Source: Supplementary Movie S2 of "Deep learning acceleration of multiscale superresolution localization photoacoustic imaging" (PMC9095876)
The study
The authors image blood vessels in live mice by locating many small absorbers and adding up their positions, which needs many raw frames. They test what neural networks produce from images built with fewer frames or droplets, in mouse ear and mouse brain.

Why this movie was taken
It shows how the brain images are formed by photoacoustic computed tomography. An anaesthetised female Swiss Webster mouse (scalp opened, skull intact) received dye droplets through the left carotid artery. Each droplet's centre was located and added to a 2D image of the cortical layer; black to red to yellow-white is presumably increasing photoacoustic amplitude. Left: the network's input image (20,000 droplets in total), later replaced by the network output, as labelled. Right: the dense localization-based image (240,000 droplets in total). Printed counters give droplet count and imaging time, from 0.6 min to 2.5 min (left) or 30 min (right). Frames show accumulation, not live motion. Scale bar 1 mm.

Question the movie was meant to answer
How does a network output made from a small number of droplets compare with the image built from the full number, in vessel detail and acquisition time?

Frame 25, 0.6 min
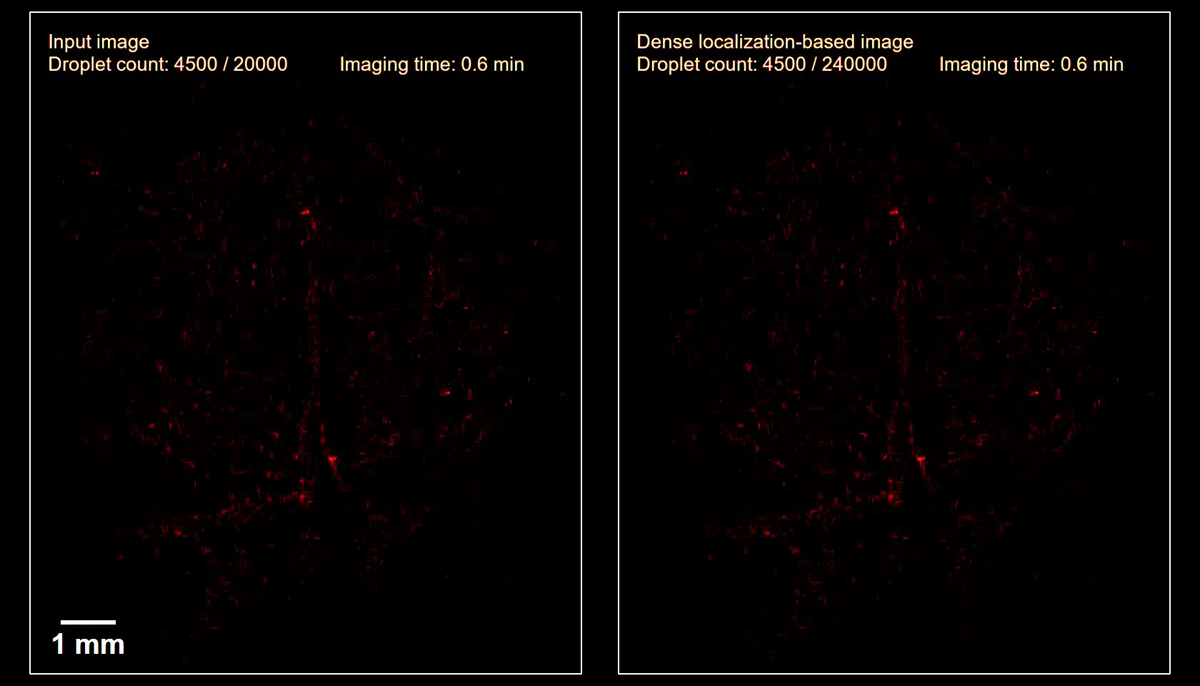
The system is the blood supply of the mouse cortex. Carotid blood reaches the brain through the cerebral arteries, spreads over the surface in pial branches, dives into the cortex to feed capillaries, then drains through veins into large dural sinuses. Dye droplets ride in this blood, so each localized droplet marks a point inside a perfused lumen. A vessel is drawn only after enough droplets have crossed it. High-flow trunks should fill in early, while small branches, which droplets enter rarely, need far longer. The experiment asks whether a network can infer the vessel tree from 20,000 droplets as well as 240,000 show it directly.

At 0.6 min the tree is barely sampled: both panels hold the same 4,500 droplets and look alike. A midline track, probably the superior sagittal sinus, already stands out; it splits posteriorly, and one arm continues sideways like a transverse sinus. If so, some droplets have passed through to the venous side, though a midline artery could contribute in this flat view. Droplets lie about equally in both hemispheres. In the earlier protocol this one resembles, the left carotid catheter points toward the heart, which then pumps the droplets to the brain through the right carotid (PMC6445830); if the same was done here, filling on both sides is expected. Elsewhere they form isolated dots and short segments, so the gaps reflect missing droplet passages, not missing vessels.

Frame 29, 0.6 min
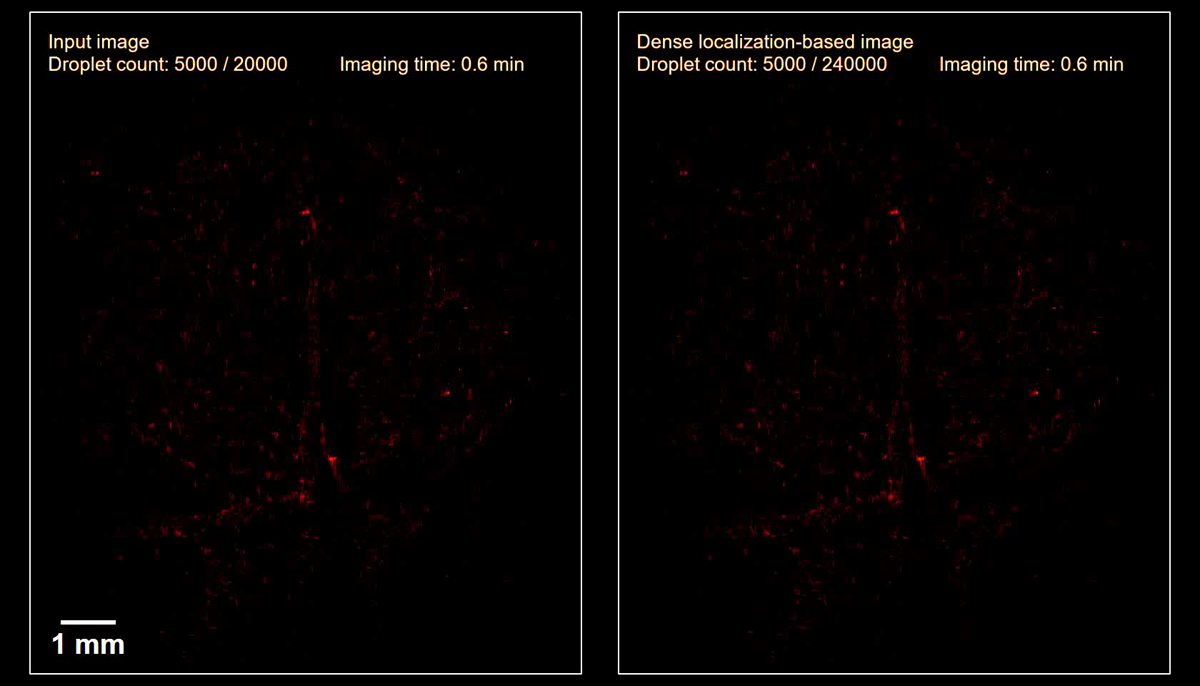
The cortical vessel map does not visibly change over this step. The droplet count rises from 4,500 to 5,000 in both panels, while the clock still reads 0.6 min. At the final rate of 20,000 droplets in 2.5 min, 500 droplets represent only about four seconds of blood flow, so no change in the vessels themselves need be involved.

The midline track, its posterior fork and the scattered cortical segments keep the same gaps, and no new branch joins up. Spread across both hemispheres, so few passages would seldom fall in the same small vessel twice. Still, an 11% addition should leave some new dots, so the displayed map may be lagging behind the counter. This step therefore cannot tell us which vessels carry the most droplets, and the vessel identities proposed earlier remain untested.

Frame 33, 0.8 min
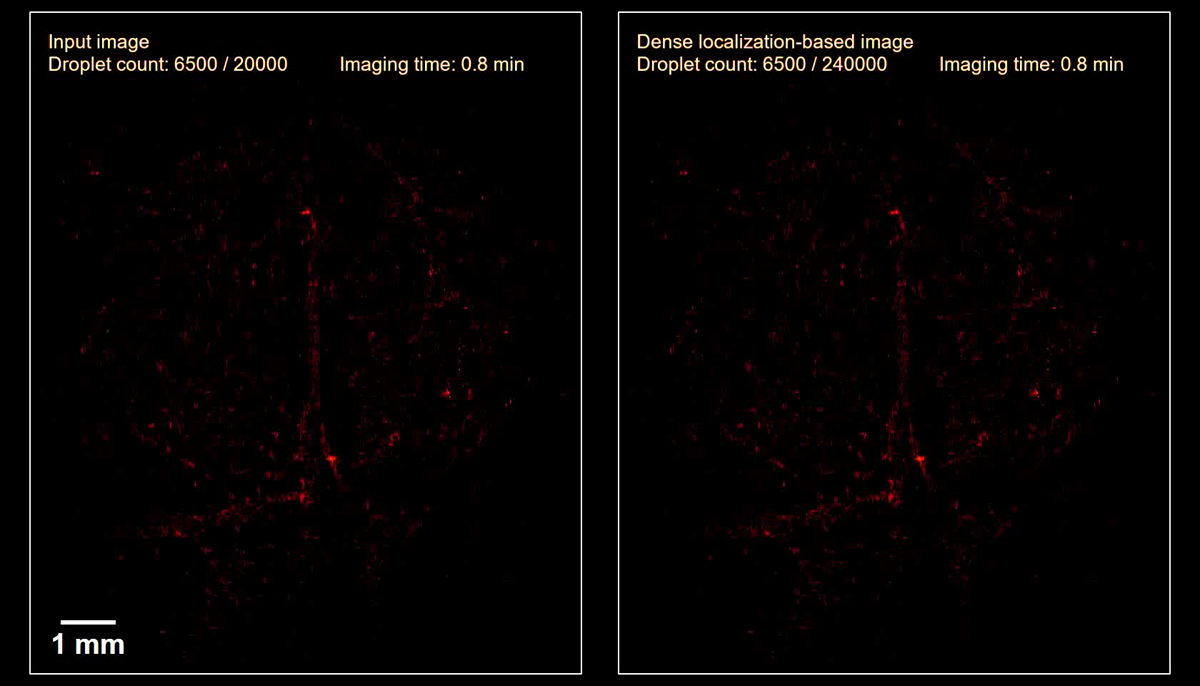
Fresh droplets have gone mostly through vessels already partly drawn, so the larger channels are closing their gaps before the fine network appears. With 1,500 more droplets, about 11 seconds of flow at the final rate, the midline track becomes more continuous and its posterior fork stronger. That is expected of a wide, high-flow channel such as the sagittal sinus, which collects blood from much of the cortex, though repeated passages alone cannot tell vein from artery.

In the hemisphere opposite the long sideways arm, scattered points now line up into a broken chain running from the front toward the side, probably a surface artery or vein. A shorter oblique segment beside the fork also strengthens. Most of the cortex between these vessels remains isolated dots.

The gains appear in one step after the counter had passed 5,500 without visible change, supporting the suspected display lag; the order in which vessels filled cannot be read. Both panels still match, so the network remains untested.

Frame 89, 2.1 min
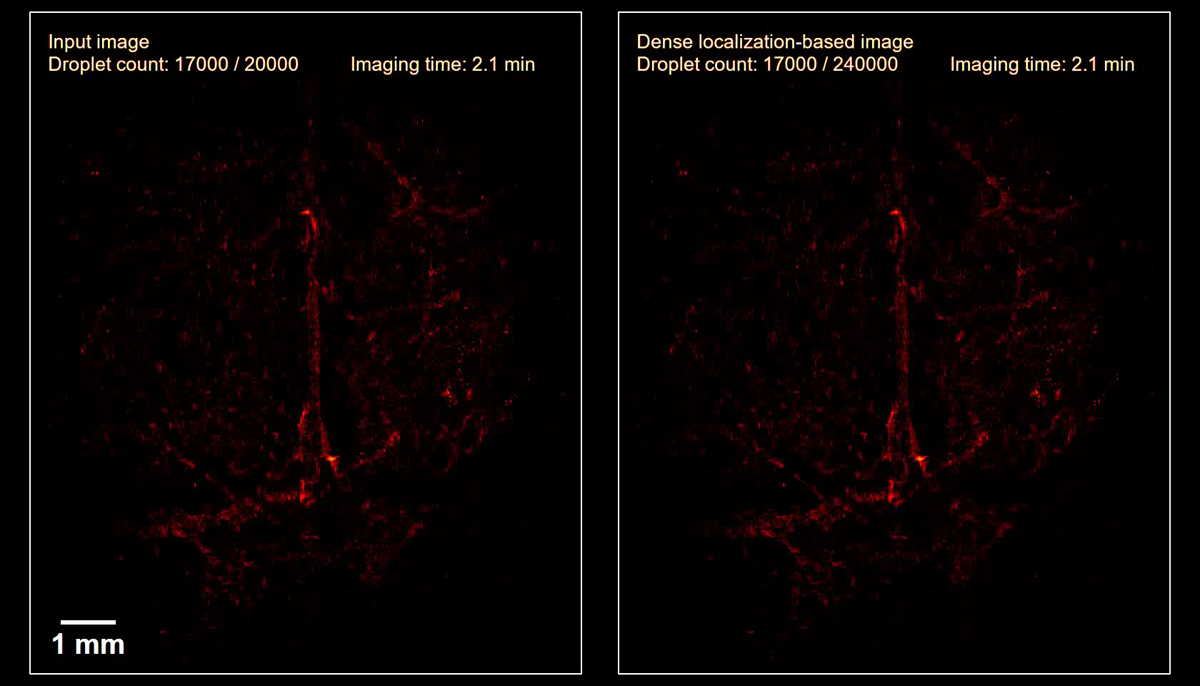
Droplet passages are now tracing connected branches of the cortical blood supply, not just its trunks, and one hemisphere fills faster. With 10,500 more droplets over 1.3 min, the midline track is almost continuous, and both arms of its posterior fork are clear. Thin parallel lines within it could be an artery and vein overlapping in this flat view, or one wide sinus: in earlier work the sinus looked hollow, probably because slow droplets near the wall are easier to catch than fast central ones (PMC6445830).

The short oblique segment beside the fork now reaches back to one arm, and a roughly mirror-image chain approaches the sideways vessel on the other side. This paired layout strengthens the case for veins converging on posterior sinuses, though without flow direction it remains a guess. Toward the front, part of the earlier broken chain resolves into a branching surface vessel, and another branch extends sideways from near the midline.

The hemisphere with these branches now carries about 1.4 times the signal of the other, from near equality at 0.6 min. Unequal arterial supply, with the left carotid cannulated, could cause this, as could a tilted imaging plane. Much of the cortex is still dots. The panels still match, so the network remains untested.

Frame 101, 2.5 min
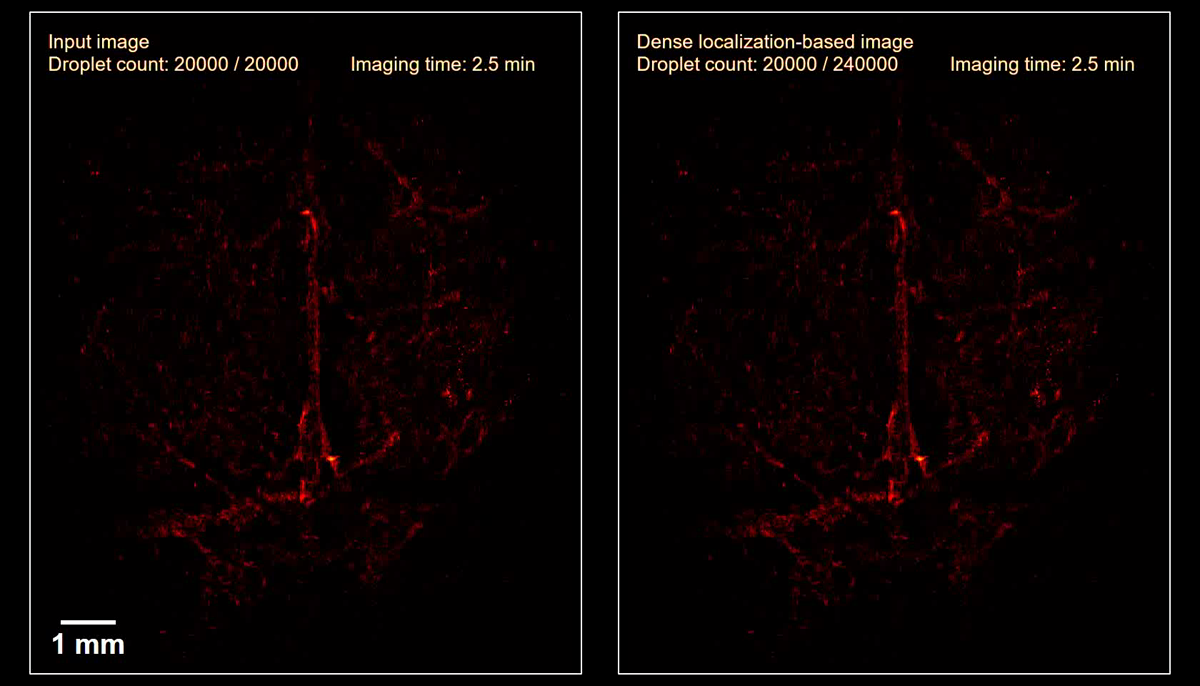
The cortical vessels show no clear change in layout: another 3,000 droplets, about 0.4 min of blood flow, fall largely along channels and patches already drawn. The midline track, its posterior fork and the branching surface vessel toward the front keep their courses, and no new branch clearly joins up. The clock advances exactly in step with the count, about 8,000 per minute, so it may be calculated from it and cannot show whether delivery is steady.

The midline, fork and sideways vessel take only about a third of the added signal. The rest is spread thinly over a much larger area of cortex, so each small branch still waits for rare passages.

The input is now complete at 20,000 droplets, one-twelfth of the full count. It holds a nearly continuous trunk system but only dots and fragments across much of the cortex between. A network working from this has good evidence for the large vessels, but must infer how the fragments connect. The panels still match, so that inference has not yet been tested.

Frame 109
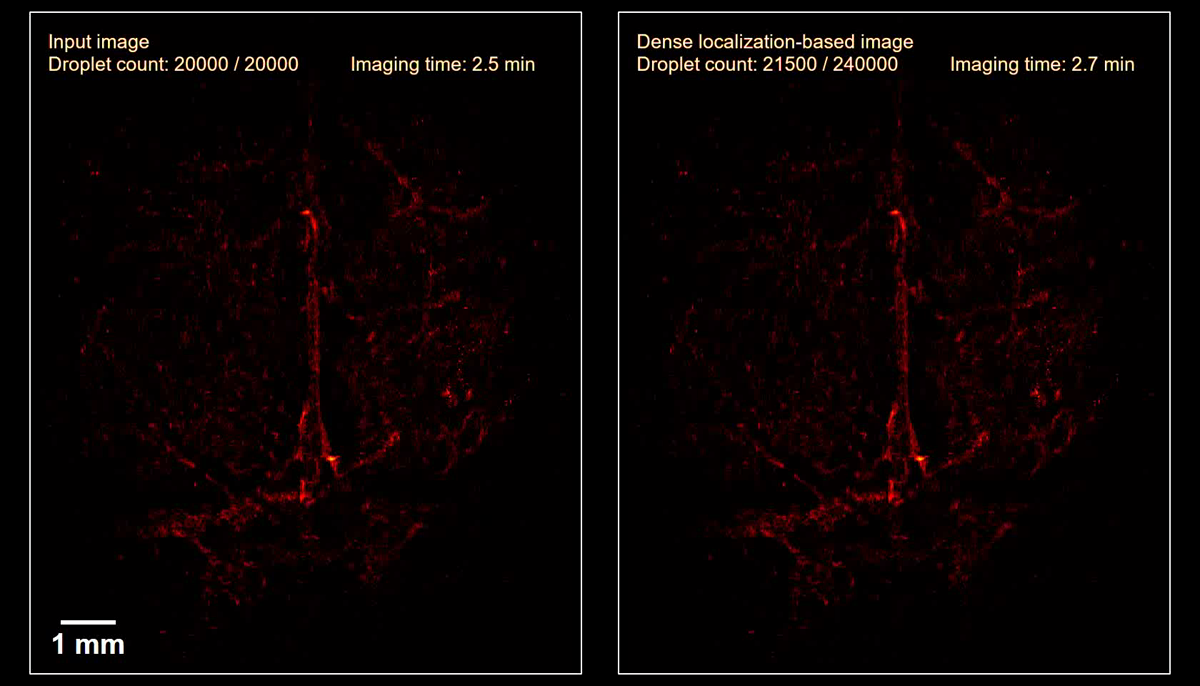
The cortical vessels keep the same layout, and from here only the dense map goes on sampling them. The input stays at 20,000 droplets and 2.5 min, while the dense count gains 1,500, nominally about 0.2 min of blood flow. The sideways branch from near the midline and a curved segment toward the back of the same hemisphere look slightly more continuous, but no new vessel clearly joins up.

These small gains appear in the input as well, although its count did not rise. They therefore look like a delayed display of earlier droplets, so the previous input picture was probably not quite complete despite its counter. The panels still look nearly alike: 7.5% more droplets adds little where small branches are rarely entered. Any later difference before the network output appears should mostly reflect continued perfusion sampling. The network itself is still untested.

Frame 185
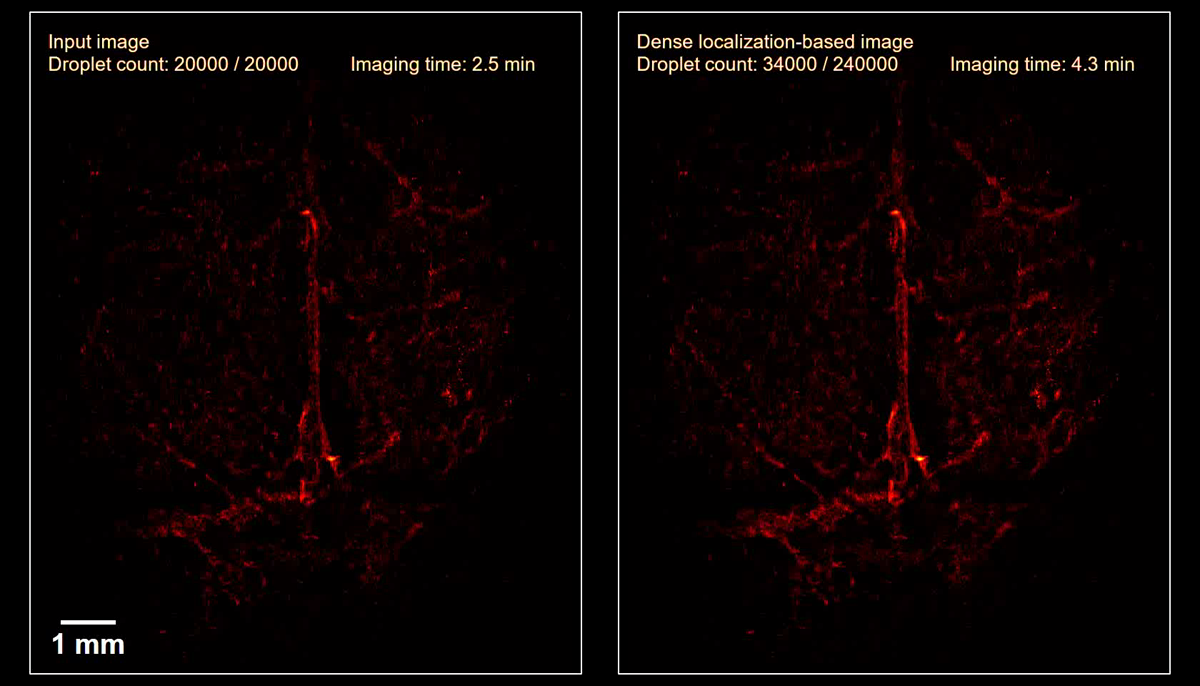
Continued blood flow through the cortex now separates the two maps: the dense panel gains 12,500 droplets over 1.6 min, while the input stays fixed at 20,000. The stronger vessels reflect accumulated passages and need no rise in flow.

The known channels gain strength. The midline trunk strengthens, most of all relative to before toward the front, the long sideways arm fills more evenly, and a thin curved channel between the arms of the posterior fork becomes clearer. The frontal branching vessel and the sideways branch from near the midline also close gaps. Their unchanged courses suggest that droplets keep following the same lumens, as expected of real vessels rather than chance alignments.

About 70% of the added signal nevertheless falls outside the midline, fork and sideways vessel, over the wider cortex. There it forms a denser scatter and some faint broken rows, probably from smaller vessels, with few continuous lines. The hemisphere that filled first still leads, but less strongly. Even 1.7 times the input count therefore leaves the fine network poorly resolved. The network output has not yet appeared.

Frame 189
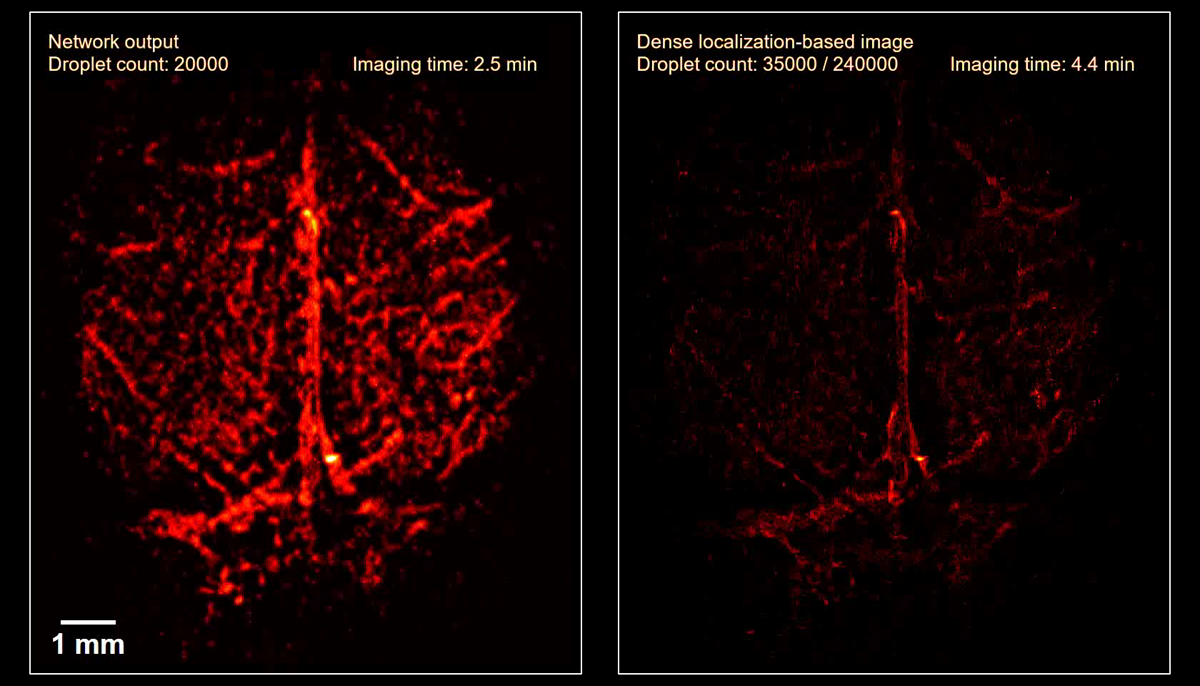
The cortical vessels themselves have not changed. The network has now inferred a fuller tree from the same 20,000 droplets, while the dense map gains only 1,000, nominally about seven seconds of flow, and keeps its layout.

The inference rests on real passages where it can be checked. The midline trunk, posterior fork and frontal branching vessel keep their courses. At the outer edge of the hemisphere with the long sideways arm, faint dots become a continuous oblique vessel. Opposite it, faint broken rows in the dense map become continuous lateral branches. The dense map presumably includes the network's own 20,000 droplets, so this match is not independent; the joins are predictions for later droplets to confirm.

The trunk looks wider than in the sparse maps, but the same droplets underlie it, so this is not dilation. Its parallel lines and the thin channel within the fork are partly merged, making neighbouring lumens harder to separate. Between the branches, a blotchy mesh could be small vessels or chance dots joined together; 35,000 droplets cannot yet decide.

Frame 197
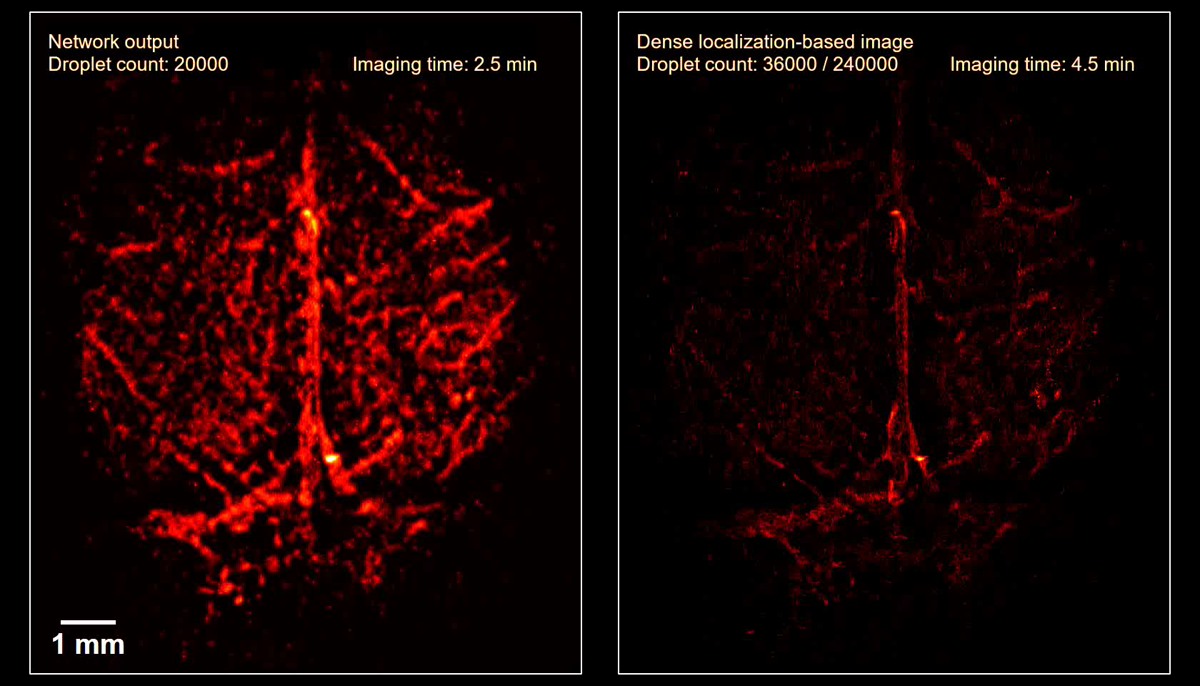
The cortical vessels show no new branch over this step. The dense map gains 1,000 droplets, nominally about seven seconds of flow and less than 3% of its total, while the network output stays fixed on its 20,000. At most, the short hooked segment at the front of the midline trunk looks slightly more continuous. That fits repeated passages through a well-fed lumen, but the change is too small to rank flow between vessels.

The network's predictions therefore gain no clear support and lose none. Its oblique vessel at the outer edge of one hemisphere is still only a faint, broken row of dots in the dense map, and the lateral branches opposite are faint rows with gaps. So few passages, shared across the whole cortex, would rarely revisit any one small vessel, so gaps that stay open here do not count against those branches. With 36,000 of 240,000 droplets, the dense map is still only 15% complete.

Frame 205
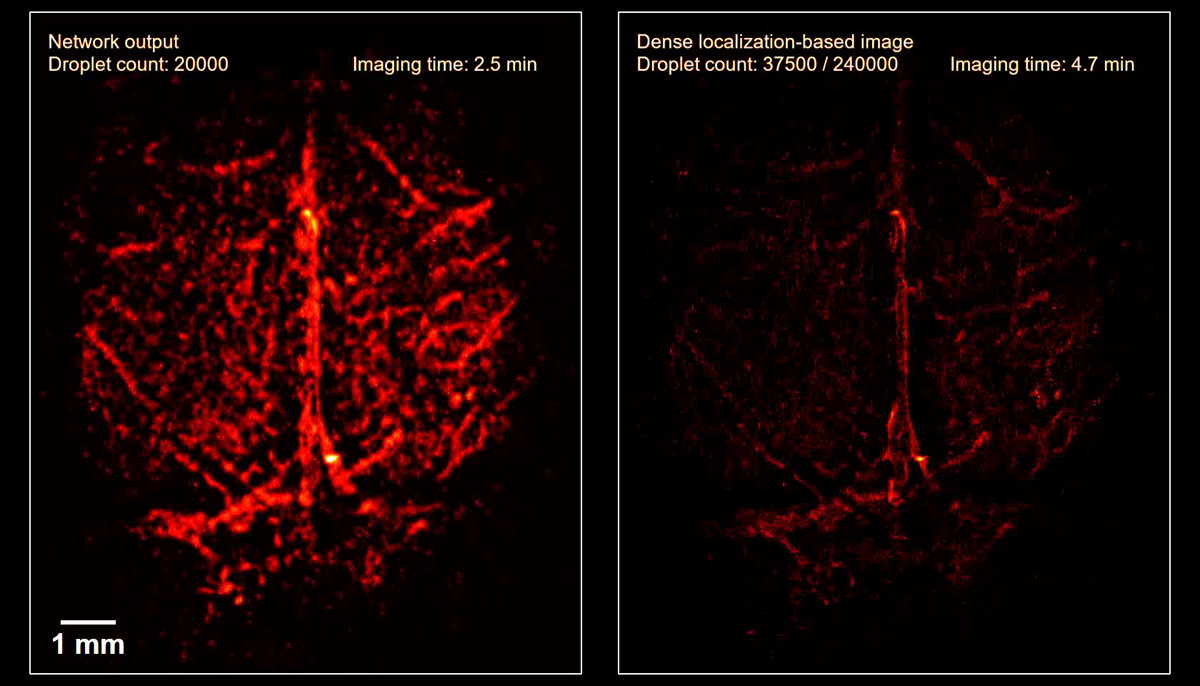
The cortical vessels show no new branch over this step. Another 1,500 droplets, nominally about 11 seconds of flow, leave the dense map's trunk, fork and side branches on the same courses, and any brightening is too slight to separate from frame-to-frame variation. The map is about 16% complete, so the network's predicted lateral branches are neither supported nor weakened.

Two small sites remain the strongest in both maps: the hooked front segment of the midline trunk and a spot on one arm of the posterior fork. A vessel that bends steeply in depth there could project many passages onto one point, as could a junction where streams converge or a place where droplets slow and are caught repeatedly. A lodged droplet is less likely if droplets were found by subtracting adjacent frames, as in earlier work, because a still object would cancel (PMC6445830). These sites therefore need not carry the most blood, and their appearance in the network output shows only that it kept a strong feature of its input.

